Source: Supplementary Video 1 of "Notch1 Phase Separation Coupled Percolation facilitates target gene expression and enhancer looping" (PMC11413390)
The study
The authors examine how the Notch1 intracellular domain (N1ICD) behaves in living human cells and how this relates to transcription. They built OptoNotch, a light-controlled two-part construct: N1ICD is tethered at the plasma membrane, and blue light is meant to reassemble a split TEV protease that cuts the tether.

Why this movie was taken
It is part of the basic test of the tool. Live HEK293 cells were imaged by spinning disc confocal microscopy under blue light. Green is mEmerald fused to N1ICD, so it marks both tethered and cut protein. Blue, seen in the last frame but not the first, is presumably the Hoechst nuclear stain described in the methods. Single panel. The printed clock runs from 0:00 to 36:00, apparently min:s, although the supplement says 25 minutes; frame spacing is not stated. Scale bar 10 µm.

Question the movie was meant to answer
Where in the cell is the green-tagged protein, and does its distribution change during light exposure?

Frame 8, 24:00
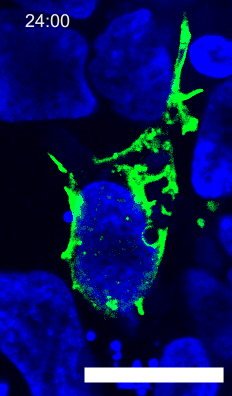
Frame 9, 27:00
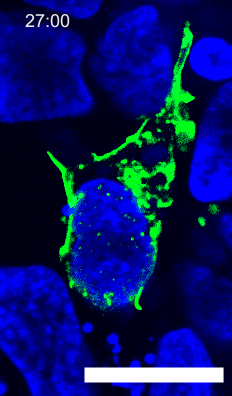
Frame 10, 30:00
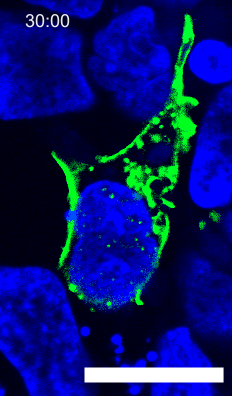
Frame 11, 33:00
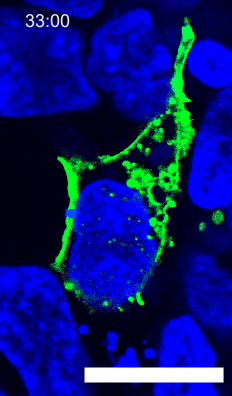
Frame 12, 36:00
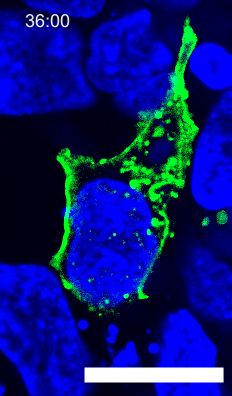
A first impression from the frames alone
Nucleus-associated N1ICD foci hold their positions and become brighter late, with no diffuse nuclear pool. Seen: faint specks lie over the nucleus from 3:00. Bright foci number two to five up to 24:00, eight at 27:00, six or seven at 30:00 to 33:00 and nine at 36:00. Many keep their arrangement relative to the nucleus between frames. Established: free N1ICD enters nuclei and can form puncta with RBPJ and MAML1. Inference: a small released fraction may be captured straight into stable foci, so the foci would report release before any diffuse rise. The gain is modest, and focus drift, display clipping or surface-attached vesicles could mimic it.

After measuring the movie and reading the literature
Notch spots over the nucleus become more numerous
In the one cell filmed, small bright spots of light-released Notch fragment become more numerous over the nucleus during light and keep a partly stable pattern, which is the behaviour the source paper already reports.

What this movie cannot show comes first. It is one cell in one plane, without a lamin marker, dark control or uncleavable-mutant movie. It cannot prove that the specks are inside the nucleus, that they are cut protein, or that light caused them. More than 80% of central nuclear green pixels are exactly black in the frames sampled, so 'no diffuse pool' cannot be judged.

Notch's intracellular domain acts in the nucleus once cut from the membrane. The first reader saw specks over the nucleus holding position and brightening late.

The specks are real and become more numerous. In an area of constant size there are none at 0:00, 4 at 3:00, 6-8 up to 24:00 and 9-12 from 27:00. The left neighbour nucleus stays at zero green in 12 of 12 frames while its dye rises ninefold, so dye bleed-through is not the cause. The pattern is partly kept: in 9 of 9 intervals more specks match than random points would, most clearly 13 of 15 at the end, though in three intervals the best random set did as well.

Several results go against the description, or against my earlier reading. Individual foci do not brighten: mean contrast is flat from 27:00 to 36:00. The rise within 3-24 min is not significant alone (p 0.06), and there is a step at 27:00. An off-cell green blob fades to 24:00 and then recovers, so refocusing may contribute to that step. Link residuals are no smaller than chance, so I make no claim about positional precision.

The likeliest account is the authors' own: released N1ICD gathers in nuclear condensates. Of this movie they write that nuclear N1ICD becomes 'predominantly localized to discrete nuclear foci', prominent from 8 min. Fig. 2B shows it, Fig. 2C shows a mutant without it, and Fig. 2D plots 50 cells per condition. Foci nearly vanish without RBPJ, and hexanediol turns them into even nuclear signal. More activated cells with nuclear foci appear in Extended Data 5 and 10. In Movie 2, 54 of 89 foci still match at frame 340, against at most 16 by chance. PMC13674738 independently reports N1ICD puncta with RBPJ and MAML1.

The extra idea, that foci capture protein before any diffuse rise, is neither supported nor excluded. Raw z-stacks at shorter intervals with the mutant would decide. What remains beyond the paper is a modest correction: more foci, not brighter ones, in one cell. I score it low.

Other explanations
1. Focus drift or cell retraction changes which foci are in the plane. About 45% as a contributor to the 27:00 step, about 12% as the whole cause. For: the off-cell blob fades to 24:00 and recovers by 33:00; the 3-24 min trend alone is not significant in the fixed ellipse (p 0.06). Against: foci go from 0 to 4-8 while the blob both rises and falls, and the blob recovers mainly after 27:00, when the count is flat.
2. Surface or endocytic vesicles above or below the nucleus. About 12%. For: many vesicles, no z-stack, and link residuals no tighter than chance. Against: 9 of 9 intervals keep more of the pattern than random points; in the mutant of Fig. 2C cytoplasmic signal persists without foci over the nucleus (one displayed cell).
3. Display scaling or Hoechst bleed-through creates the foci: under 5% (left neighbour 0 green). Clipping does explain why absence of a diffuse pool cannot be read.
4. Direct capture bypassing a diffuse phase: about 7%, neither excluded nor tested.

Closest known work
Nearest: PMC11413390 (source, opened), same construct and movie, light-driven nuclear foci. Left as new: only a focus-by-focus measurement in one clipped movie, which is a correction rather than a finding.
PMC13674738 (opened at matching passages): live N1ICD-eGFP nuclear puncta in HEK293T, dissolved by hexanediol, fusing and separating, colocalising with RBPJ and MAML1; no light release.
PMC10309584 (opened at matching passages): blue-light TEV release of NICD in Drosophila, nuclear accumulation and CSL recruitment at E(spl)-C; no nuclear foci time course in those passages.
PMC11087053 (opened at matching passages): Notch-dependent Mastermind/CSL hubs at a target locus; notes NICD nuclear levels are often below detection.
PMC8441390 (opened at matching passages): light-driven NICD nuclear accumulation in fly embryos; no foci in passages read.
PMC9118860 (opened at matching passages): another human optoNotch, relocation to the nucleus; foci, puncta and condensate gave no match.

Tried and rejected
Global blue threshold failed on early nuclei; watershed failed on late ones. Mixed masks changed method at 24:00 and the ROI grew 10-25%, so counts were repeated in a fixed ellipse: this weakened the claim of a steady 3-24 min rise (p 0.06) and restored a step at 27:00. Link residual as evidence of fixed positions: rejected, no smaller than random. Per-focus brightening: not found. Diffuse nuclear rise: no trend, 1.6-3.6% non-focus pixels above zero, but clipped. Movie 7 contrast (median/p95 0.57-0.61 versus 0.26-0.27 in Movie 2) shows the measure can detect broad signal, in a different clip and display. Hoechst bleed-through: rejected by the left neighbour.

